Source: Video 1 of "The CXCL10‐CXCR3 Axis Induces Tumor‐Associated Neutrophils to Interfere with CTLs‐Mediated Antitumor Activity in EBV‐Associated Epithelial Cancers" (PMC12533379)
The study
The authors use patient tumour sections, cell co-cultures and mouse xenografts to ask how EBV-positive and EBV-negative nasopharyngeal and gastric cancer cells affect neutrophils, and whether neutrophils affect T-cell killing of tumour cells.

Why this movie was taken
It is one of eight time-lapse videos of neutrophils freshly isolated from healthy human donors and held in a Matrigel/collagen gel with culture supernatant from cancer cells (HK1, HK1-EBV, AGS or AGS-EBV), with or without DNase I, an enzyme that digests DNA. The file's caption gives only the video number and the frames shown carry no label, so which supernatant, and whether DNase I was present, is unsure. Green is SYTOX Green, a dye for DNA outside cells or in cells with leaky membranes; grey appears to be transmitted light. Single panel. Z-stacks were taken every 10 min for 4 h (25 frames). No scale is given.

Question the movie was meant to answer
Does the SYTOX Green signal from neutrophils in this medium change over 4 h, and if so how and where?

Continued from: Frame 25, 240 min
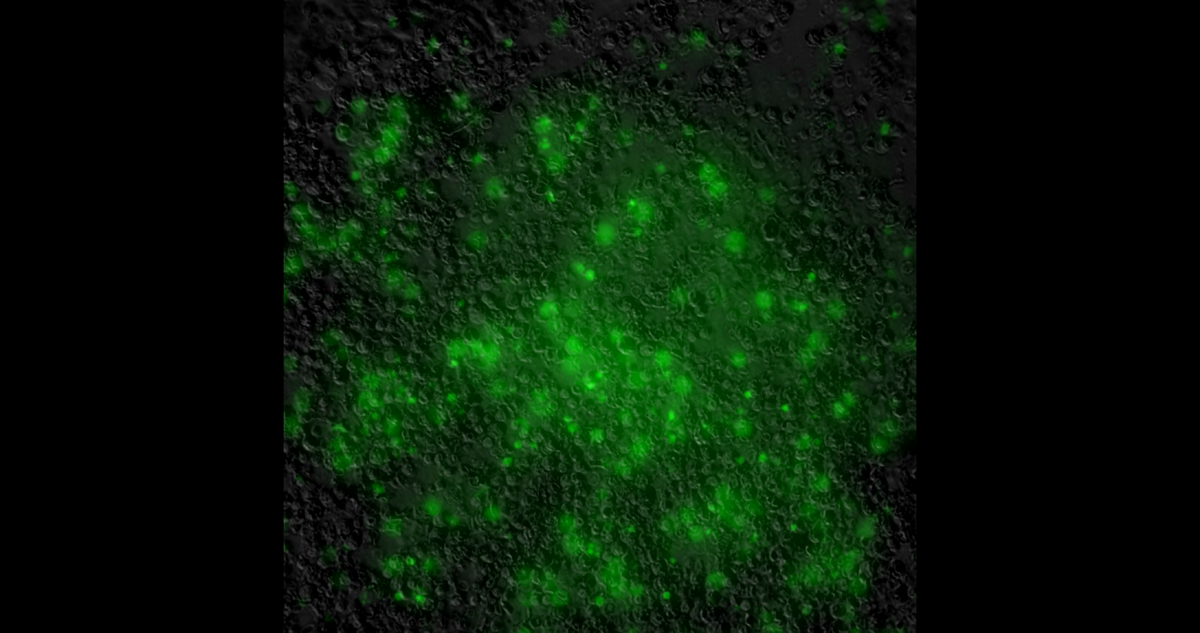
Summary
Neutrophils keep their DNA behind intact membranes until they die or release chromatin, and SYTOX Green binds it only once it is accessible. At 0 min most of the crowd excludes the dye, and scattered compact sources are probably cells damaged during preparation. In the first 40 min already permeable cells and the haze over the gel brighten together, probably as dye soaks in, while single cells become newly labelled. By 60 min one soft patch draws out into a smear a little over two cell diameters long, the first candidate for released chromatin, but it is gone by 130 min. New sites keep appearing at about five per 10 min from start to end, with no synchronous wave, and almost none is lost. Some are round, soft and cell-sized, as expected of swollen chromatin in a leaky cell or of a cell out of focus; others are sharp and smaller than a cell, as expected of condensed nuclei. Wider patches appear mostly to be such units lying together. The haze peaks near 80 min and then declines. Unlabelled cells rearrange freely in the first hour and much less afterwards.

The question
Partly answered. The discrete SYTOX signal rises over 4 h: labelled sites roughly double (about 110 to 220; several can belong to one nucleus) and the area standing out from its surroundings grows about threefold, from under 4% to about 11% of the field. The rise is steady and scattered, without a plateau, and the area slows only after about 220 min. Total brightness does not follow it, because the haze rises by about half and then falls. The movie does not show whether this is NET release or permeabilised dead cells: no strands are resolved, most label stays within one cell diameter, and focus shifts can mimic new label. NETs are usually recognised as areas much larger than single cells (PMC10285529). Spontaneous death is a real alternative, since unstimulated neutrophils begin to die after about three hours in culture (PMC5423591). Nor can the rise be attributed to the tumour supernatant. Sibling movies, also of unknown condition, differ widely: in Video 3 a bright mass spreads over many cells, while in Video 2 the number of labelled sites does not rise. This movie lies between. Persistence does not exclude DNase I, nor does the fading smear prove it.

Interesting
1. Label had different fates: the smear vanished between 70 and 130 min, and one compact source below the centre faded after about 110 min, yet nearly all other sites lasted. The patch later seen near the smear is made of neighbouring round cells, not the smear returning. Chromatin packing or nuclease access may differ. Confidence is low to moderate, given possible depth shifts. Full z-stacks, citrullinated-histone and elastase staining, and DNase I added mid-movie would test this.

2. New sites appeared no closer to existing labelled sites than random positions in the crowd (median about one and a half cell diameters in both cases). This argues against released histones or proteases killing immediate neighbours, and for independent, cell-by-cell death. Confidence is moderate, since depth is collapsed here. Tracked onset times in three dimensions, with histone blockade or elastase inhibitors, would test it.

3. Unlabelled cells slowed after the first hour, while some cell-free gaps near the centre became more occupied and a gap opened toward the upper edge. Neutrophils may crawl together early, as in swarming described elsewhere, then stop as they age or crowd; gel settling or focus could contribute. Confidence is low. Tracking membrane-dyed cells with and without leukotriene B4 receptor blockade would test it.

